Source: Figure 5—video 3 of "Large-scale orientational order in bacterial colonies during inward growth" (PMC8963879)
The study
The authors film and simulate rod-shaped bacteria growing on flat surfaces, and ask how the cells orient when a growing population surrounds an empty area, compared with a colony that only expands outward.

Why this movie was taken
Other movies use a different Bacillus subtilis strain; this one uses the biofilm-forming strain B. subtilis 168 (BAK47), which carries GFP (Pveg-sfGFP), so the bacteria appear bright in a single grey fluorescence channel. Bacteria were spread at random, then blue light through a photomask killed those outside a ring (annulus). The optimised pattern has a 400 µm inner and 800 µm outer radius. The surface is not stated for this movie; related experiments used a low-friction polycarbonate membrane on nutrient agar. One panel. The printed clock, read as h:min:s, runs from 00:02:16 to 10:07:36; the paper gives 5–10 min between images. No scale bar is visible in the two frames seen. The last frame is almost black, which the paper does not explain.

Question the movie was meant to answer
How do biofilm-forming bacteria grow and orient over time when they start from a ring?

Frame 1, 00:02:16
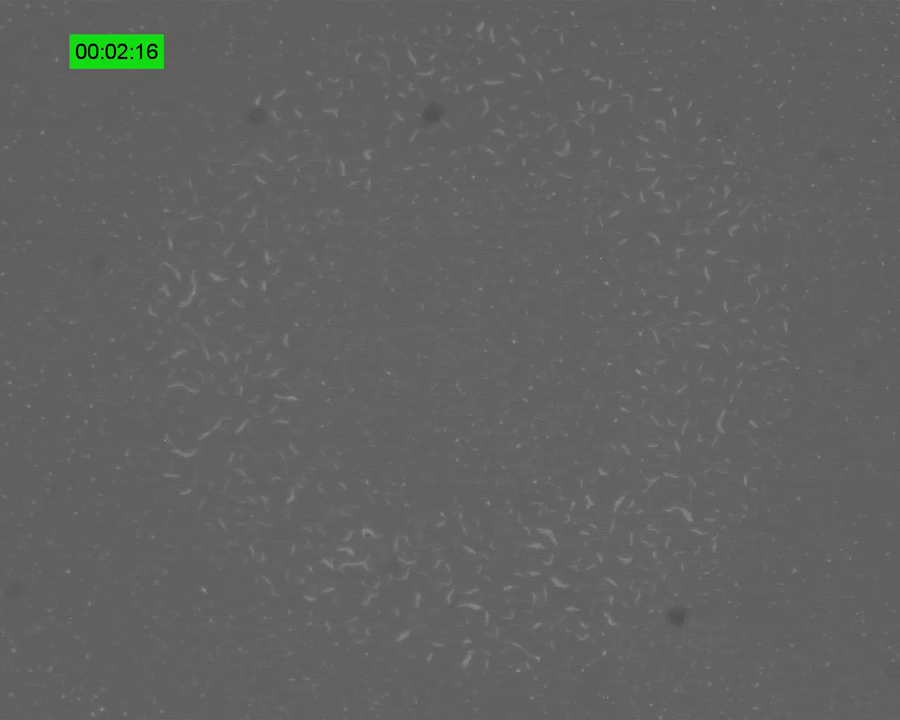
*Bacillus subtilis* is a rod that lengthens by inserting new wall along its sides, then divides across its middle, so each cell pushes along its own axis. Daughters of this species often stay joined end to end as chains, and biofilm-forming strains can also secrete a matrix that holds cells together. Once rods crowd, pushing and steric contact make neighbours align, while the flow created by growth can turn them. The ring puts this to the test: its outer edge can expand freely, but its inner edge must advance into a shrinking space, so the two fronts may orient cells differently. GFP from Pveg, a strong vegetative promoter, mainly marks where cell mass is.

At this point the population is sparse and not yet mechanically coupled. Short, often bent filaments, probably small chains or elongated cells, occupy a broad annulus, separated by bare surface and pointing in every direction, as expected from random seeding. Some are several times longer than others, suggesting that growth has already begun unevenly. The centre and the surroundings hold mostly small, faint specks, probably light-killed cells still retaining some GFP; one frame cannot exclude survivors that have yet to grow. No inner or outer front exists yet, only scattered founders.

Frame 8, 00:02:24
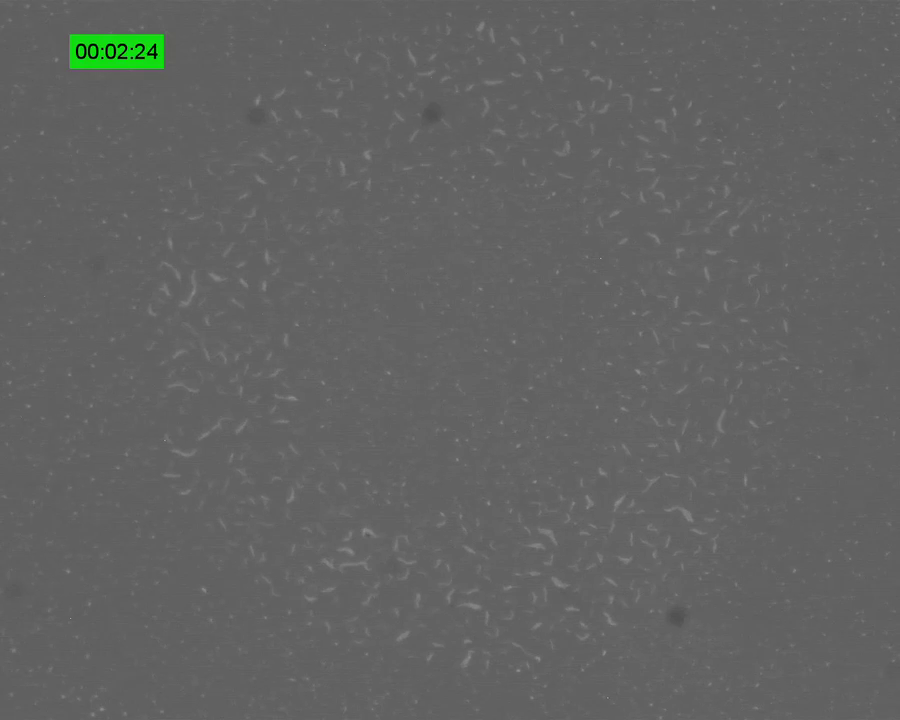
The bacteria did not visibly change, which is expected: eight seconds is well under one percent of even a 20 to 30 minute *B. subtilis* doubling time, the range typical of warm, rich medium, so any lengthening would be too small to resolve here. What the interval does show is that the founders are stationary. Filaments in the ring keep their bends, orientations and spacing, and the specks in the centre stay put too, so there is no sign of swimming, drift or tumbling. The cells are probably held against the surface by a thin liquid film, and growth, rather than motility, would then have to bring them into contact.

This stillness does not distinguish live from killed cells, since both would look the same over seconds. Length does help: at similar density, ring filaments are already about three times longer than the specks in the clearing, which fits founders that kept growing after the light treatment while their illuminated neighbours stopped.

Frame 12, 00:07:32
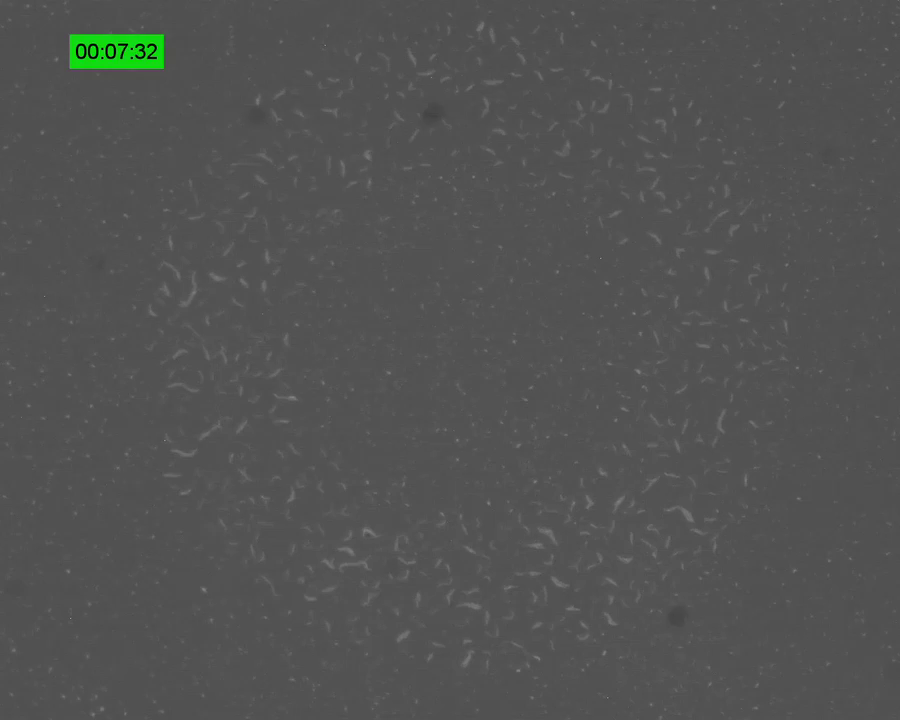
The founders show no clear growth over about five minutes, which is less informative than it sounds. A 20 to 30 minute doubling time would lengthen rods by about 12 to 19 percent, close to what could be read from filaments this small. But earlier work grew this strain on agarose at 21 °C, where a founder took about 2.5 hours to become a chain and about 7 hours to buckle (PMC6533293). If this movie was also made near room temperature, five minutes would add only a few percent, so the cells need not be in lag. Most filaments in the ring keep their length, bends and orientation; one or two seem slightly longer, but the contrast also changed.

The filaments also hold their positions, extending the evidence against swimming or drift from seconds to minutes. Neighbours remain separated, so they cannot yet align one another by pushing. The specks in the centre persist without lengthening, compatible with killed cells but not proof. The bare surface dims as much as the whole field, while the cells keep their signal above it, so this is not GFP loss.

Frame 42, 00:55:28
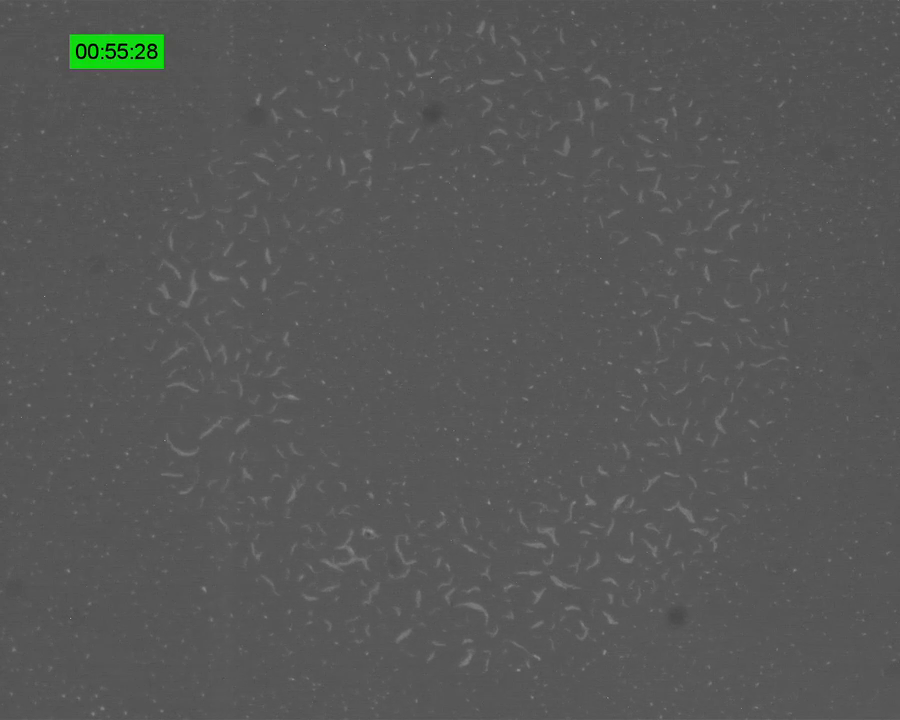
The founders in the ring are growing slowly and unevenly. Over 48 minutes the area they cover rises about 1.4-fold; an isolated founder typically gains close to a fifth in area, and a little over half gain more than 15 percent while others hardly change. That is far below the three- to fivefold gain of a 20 to 30 minute doubling time, but it fits a doubling time of roughly two to three hours, as expected if the cells grow near room temperature like this strain in earlier work (PMC6533293). A general lag is therefore not needed, although some founders may still be recovering from plating or stray light.

A few filaments on the ring's flank and bottom have become longer arcs, probably because a chain elongating along its whole length bends when surface adhesion or friction resists its sliding. Some neighbours now touch, forming forks and small tangles, yet most remain separate and there is no shared orientation. Specks in the centre and outside stay compact, which strengthens the case that light killed most of them.

If the ring has its intended size, its filaments are tens of micrometres long, hence probably multicellular chains. Since random seeding should give similar lengths everywhere, their excess over the specks points to growth before filming, with chains carried over from culture as a lesser contribution.

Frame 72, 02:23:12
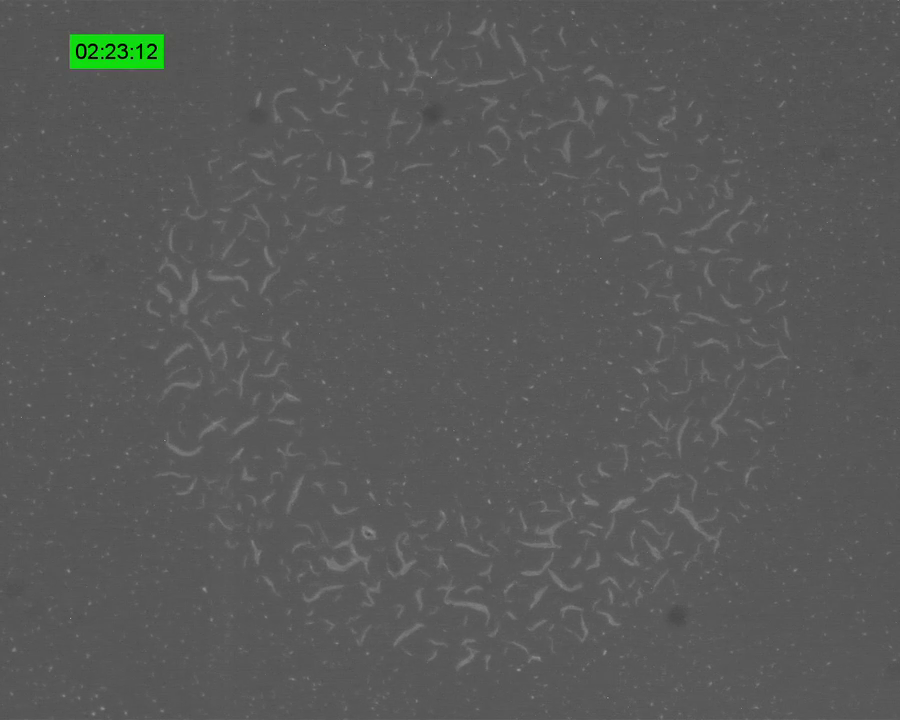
Nearly all founders in the ring are now growing, each extending largely in place. Over 88 minutes the area they cover rises about 1.8-fold, and more than nine in ten isolated founders enlarge, typically by about 45 percent, with no burst. This is the pace already seen before, a doubling in roughly two to three hours, so the population looks like one growing steadily but slowly rather than one leaving lag. Low temperature is the simplest explanation, since this strain has been grown at 21 °C for such imaging (PMC6533293), but this movie's temperature is not given, and poor nutrients or light stress could add to it.

Many filaments curve more or meet neighbours end to side, building forks and branched clusters, especially where founders were densest. Such contacts let growing chains push and deflect one another, but local orientations remain mixed and bare gaps persist. Neither edge of the ring has clearly advanced.

If the ring has its intended size, the thicker filaments are too wide for single chains, so they are probably bundles of side-by-side chains, and length underestimates cell mass. Specks in the centre and outside still do not elongate, which further supports effective killing.

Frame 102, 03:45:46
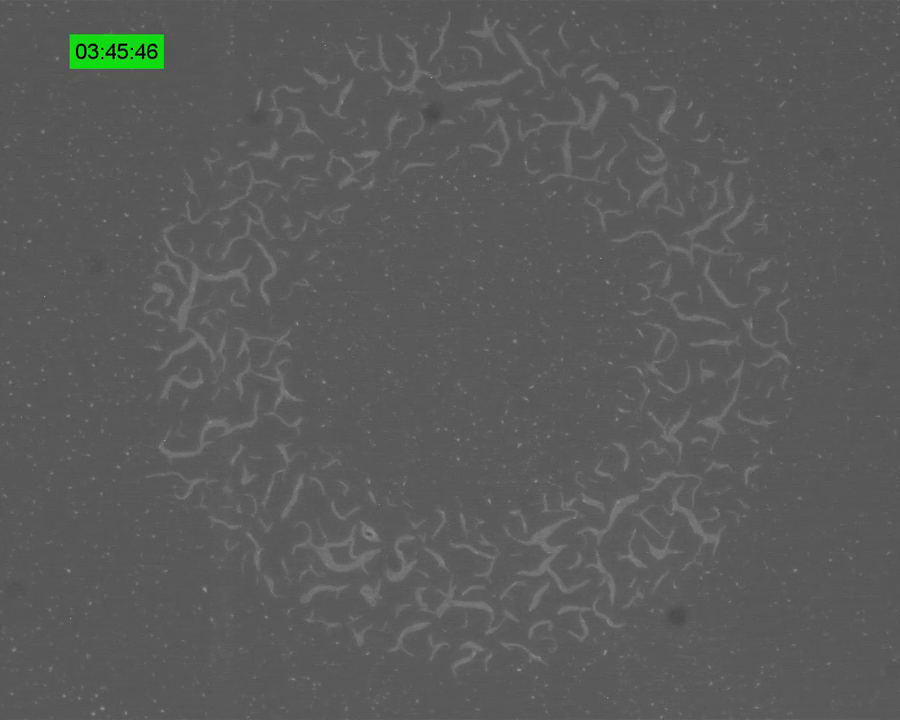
The founders are shifting from separate bundles to locally connected networks, because growth closes the gaps between neighbours faster than it moves the ring's edges. Growth is gradual throughout. Many bundles lengthen and some also broaden, and their tips run into neighbours' flanks, giving longer, kinked, branched strands, most clearly along the left flank, upper right and bottom of the ring.

Bundles that stay narrow while extending suggest that cells lie mostly along the bundle axis, with end-to-end linkage and possibly matrix keeping them together. Broadening probably comes from chains buckling and folding alongside themselves, though individual cells are not resolved. At a junction, a growing bundle can now push on its neighbour, but bare gaps still let it bend, so stress is probably shared only locally.

Accordingly, the ring shows no common orientation, and neither front has clearly advanced. Specks in the centre and outside remain compact, so killing still looks effective.

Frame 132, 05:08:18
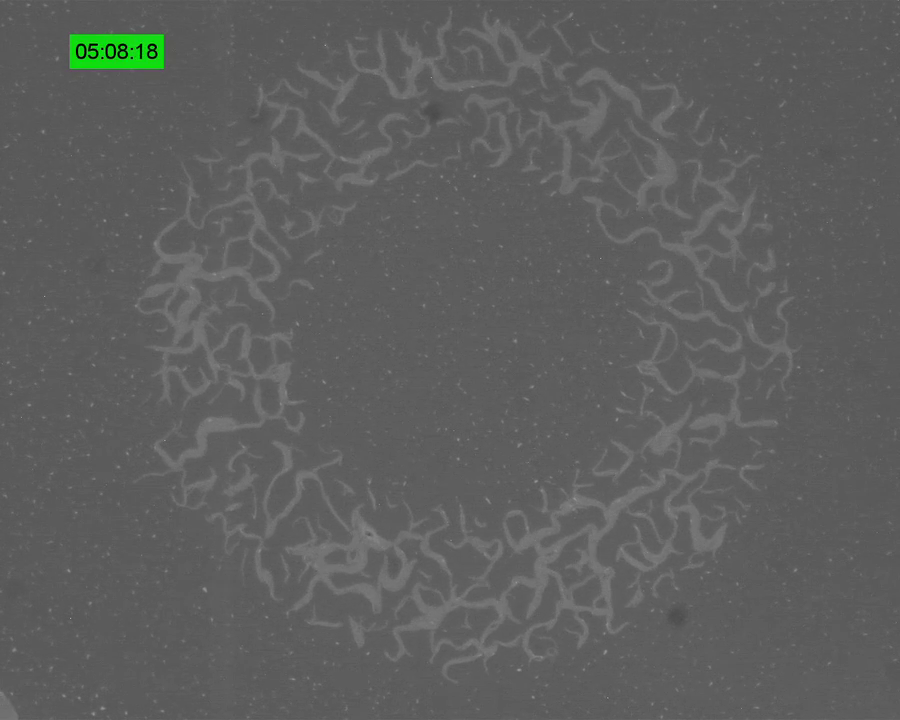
The founders' bundles are now joining into a loose mesh, with growth still going mainly into filling the ring rather than moving its edges. Bundles lengthen and widen steadily, and cover about a third of the ring. At lower left, two neighbours meet and form a tall arch, whose inner arm then reaches a thickening cluster beside the central clearing. Bundles probably bow sideways because they keep elongating while contacts or surface friction hold parts of them in place; in this strain, friction with agarose is known to make growing chains buckle locally once they pass a critical length of about 140 µm (PMC6533293). Bowing and folding then enclose bare pockets. Bundles gain area without brightening, so growth is probably sideways in a thin layer.

Longer connected paths may carry pushing forces farther, but open pockets still let bundles buckle and relieve stress. Strands within the ring show no net preference for running along or across it. Only the few thin tips reaching into the clearing point mostly toward the centre, which partly reflects that tips pointing elsewhere would not get there. A few outer tips protrude slightly, while the clearing is barely invaded and its specks do not grow.

A smooth patch has also entered at the far lower-left corner, probably a colony spreading from outside the view, founded either by bacteria beyond the illuminated area or by survivors within it.

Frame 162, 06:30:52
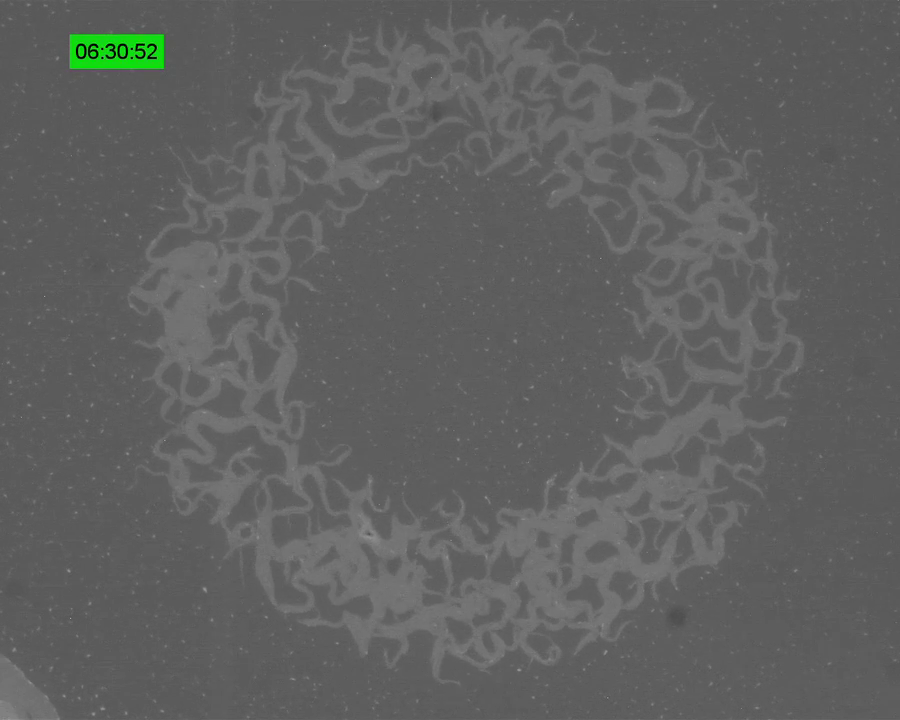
The founders' mesh is thickening into continuous patches, as growth mostly uses up the bare pockets inside the ring, whose covered share rises from about a third to a half. Bundles widen steadily and merge sideways, first on the left flank, where several fuse into a solid sheet by about 05:50, then along the bottom, where gaps shrink to small enclosed holes. Bundles elsewhere become wavier and loop back, which fits buckling: chains keep elongating while junctions or friction hold them, and folding packs new length alongside old.

One site already grows upward. A knot of chains beside the lower inner edge, brighter than its neighbours from the start, expands from about 05:40 into a streak with nearly twice the GFP signal of ordinary bundles, while wide pockets remain around it. Cells there probably lie on top of one another; in simulations of this chaining strain, colliding bent chains raise the stress and rods lift off the surface near orientational defects (PMC6533293).

The fronts lag behind. The inner edge stays ragged and barely advances. Strands at both edges now lie slightly more often along the edge than across it, but the bias is weak and other tips still point inward. Outer tips and loops protrude only slightly.

The smooth patch at the far lower-left corner advances clearly, supporting a colony spreading from outside the view. Its compact edge outpaces the ring's, probably because it has no internal pockets to absorb growth. As the ring's pockets close, more pushing should reach its fronts. Central specks remain unchanged.

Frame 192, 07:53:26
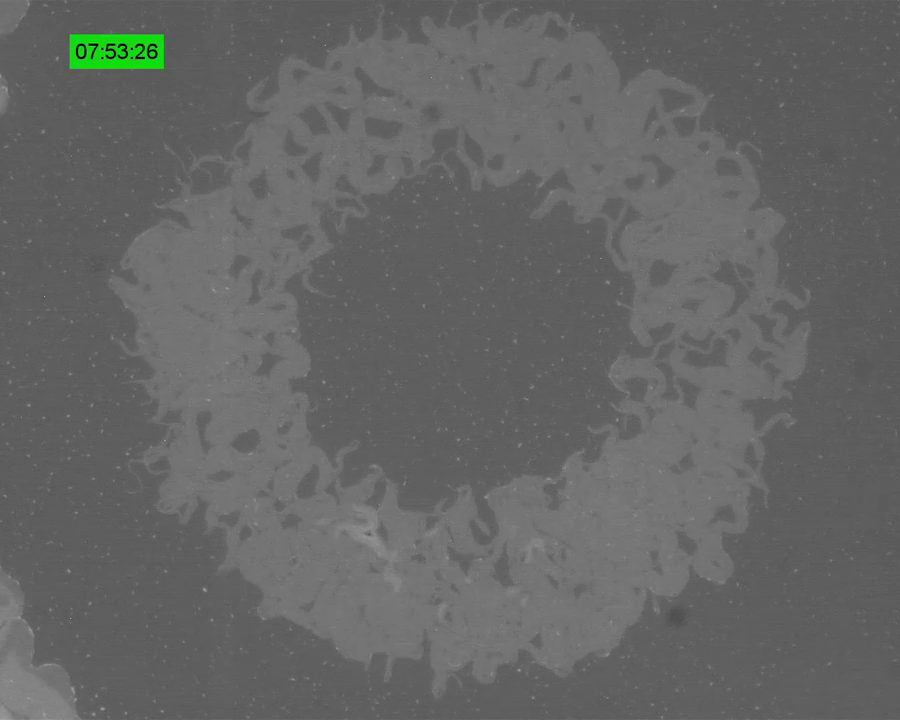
The founders' mesh is closing into a nearly continuous sheet, so growth is running out of internal space. Cells cover about half of the ring at the start and four fifths by 07:53. Bundles widen and fuse steadily, with the bottom and lower right filling first and the left flank following, while larger pockets persist at the right and upper left. Folded chains are probably being pressed side by side until they can no longer bow freely.

Growth pressure now probably reaches both edges more directly. The outer edge bulges into broad lobes that engulf the bases of protruding tips. The inner edge stays more ragged but moves a similar small distance, so that the clearing loses about a sixth of its area; some bundles run along it and others point inward. The bright knot near the lower inner edge spreads into streaks and a few new spots appear along the bottom, which suggests more stacking, where compressed cells may escape upward, though it still covers under one percent of the population. Cell orientation within the fused sheet is unresolved.

More lobed, brighter patches enter at the left and upper left; they may descend from bacteria beyond the illuminated area rather than from survivors. Central specks still do not grow.

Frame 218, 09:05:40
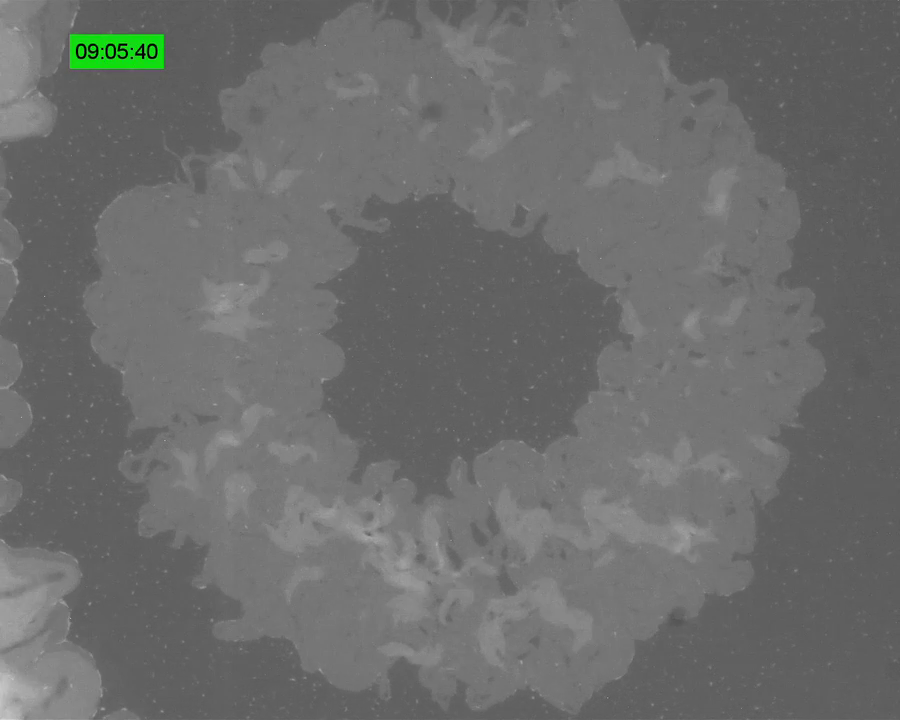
The sheet has nearly run out of internal space, so growth now goes outward, inward and probably upward. Most pockets on the left flank close by about 08:24, and those at the top and right follow. Brighter patches multiply and spread throughout, from under one percent of the sheet to roughly a tenth, taking off only once about nine tenths of the ring is covered. Their sharp borders and stepped rise in GFP signal support the earlier stacking idea: compressed chains probably buckle or slide over neighbours into a second layer. Most lie near the middle of the ring's width rather than at its edges, as expected if pressure is highest there; *E. coli* microcolonies under agarose likewise start their second layer near the centre, for mechanical reasons (PMC4208374). Stacking also surrounds open pockets at the bottom, so local crowding or crossing chains can trigger it before complete closure.

The inner front now clearly advances, and the clearing loses about a third of its area as most inward tips merge into rounded lobes. The outer front expands too, by a somewhat smaller distance, and is similarly lobed. Lobes do not reveal cell direction, so alignment at either edge remains unresolved.

Patches now line much of the left border, better fitting growth from a surviving unilluminated lawn than isolated survivors.

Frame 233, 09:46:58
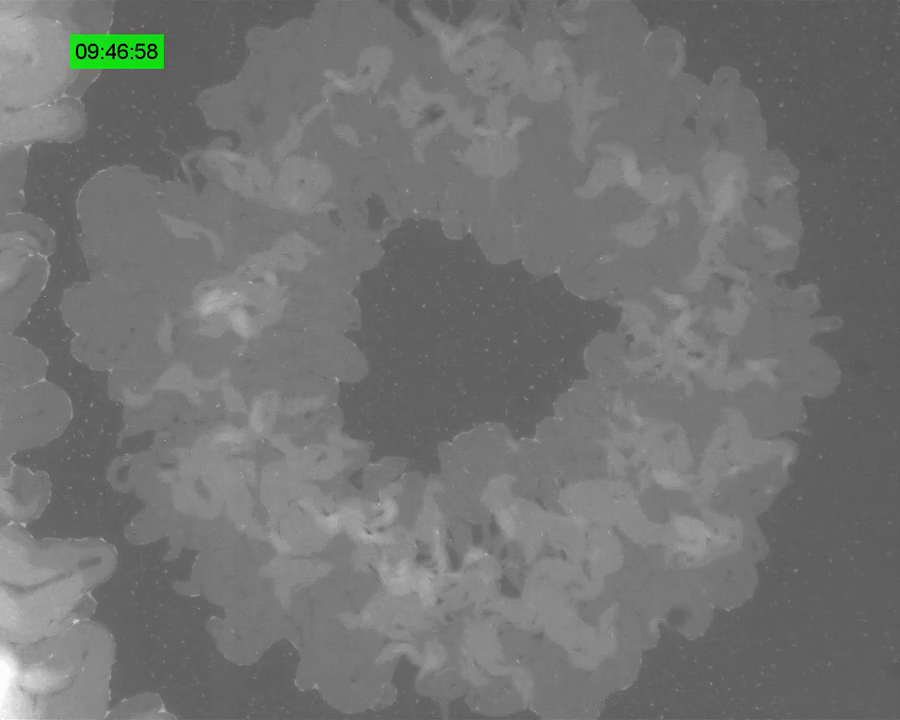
The sheet is putting growth into three directions at once: stacking upward, closing the clearing and expanding outward. Second-layer patches enlarge steadily and merge, from roughly a tenth of the sheet to nearly a third, mostly within the ring; on the lower left flank, new ones appear by about 09:26 and join older patches by 09:47. Both fronts stay mostly at the lower GFP level of the first layer, strengthening the idea that pressure is highest in the interior, while edge cells can relieve it by advancing.

The clearing loses another 30 percent or so of its area, but its front moves unevenly. The lobes at the top, upper right and bottom advance most, whereas the corners at the right and lower left barely move, and a hooked bundle at the upper left becomes sealed into a small pocket. Stacked patches reach close to both lagging corners, so cells there may be spending their growth upward instead of inward, though this is only a correlation. As this perimeter shortens, flow should squeeze cells sideways and stretch the sheet toward the centre, probably turning rods inward, but cell direction remains unresolved.

Bright specks collect along both fronts, especially in the notches between lobes, probably killed cells swept up by the moving sheet. The lobed growth from the left border also narrows its gap to the ring.

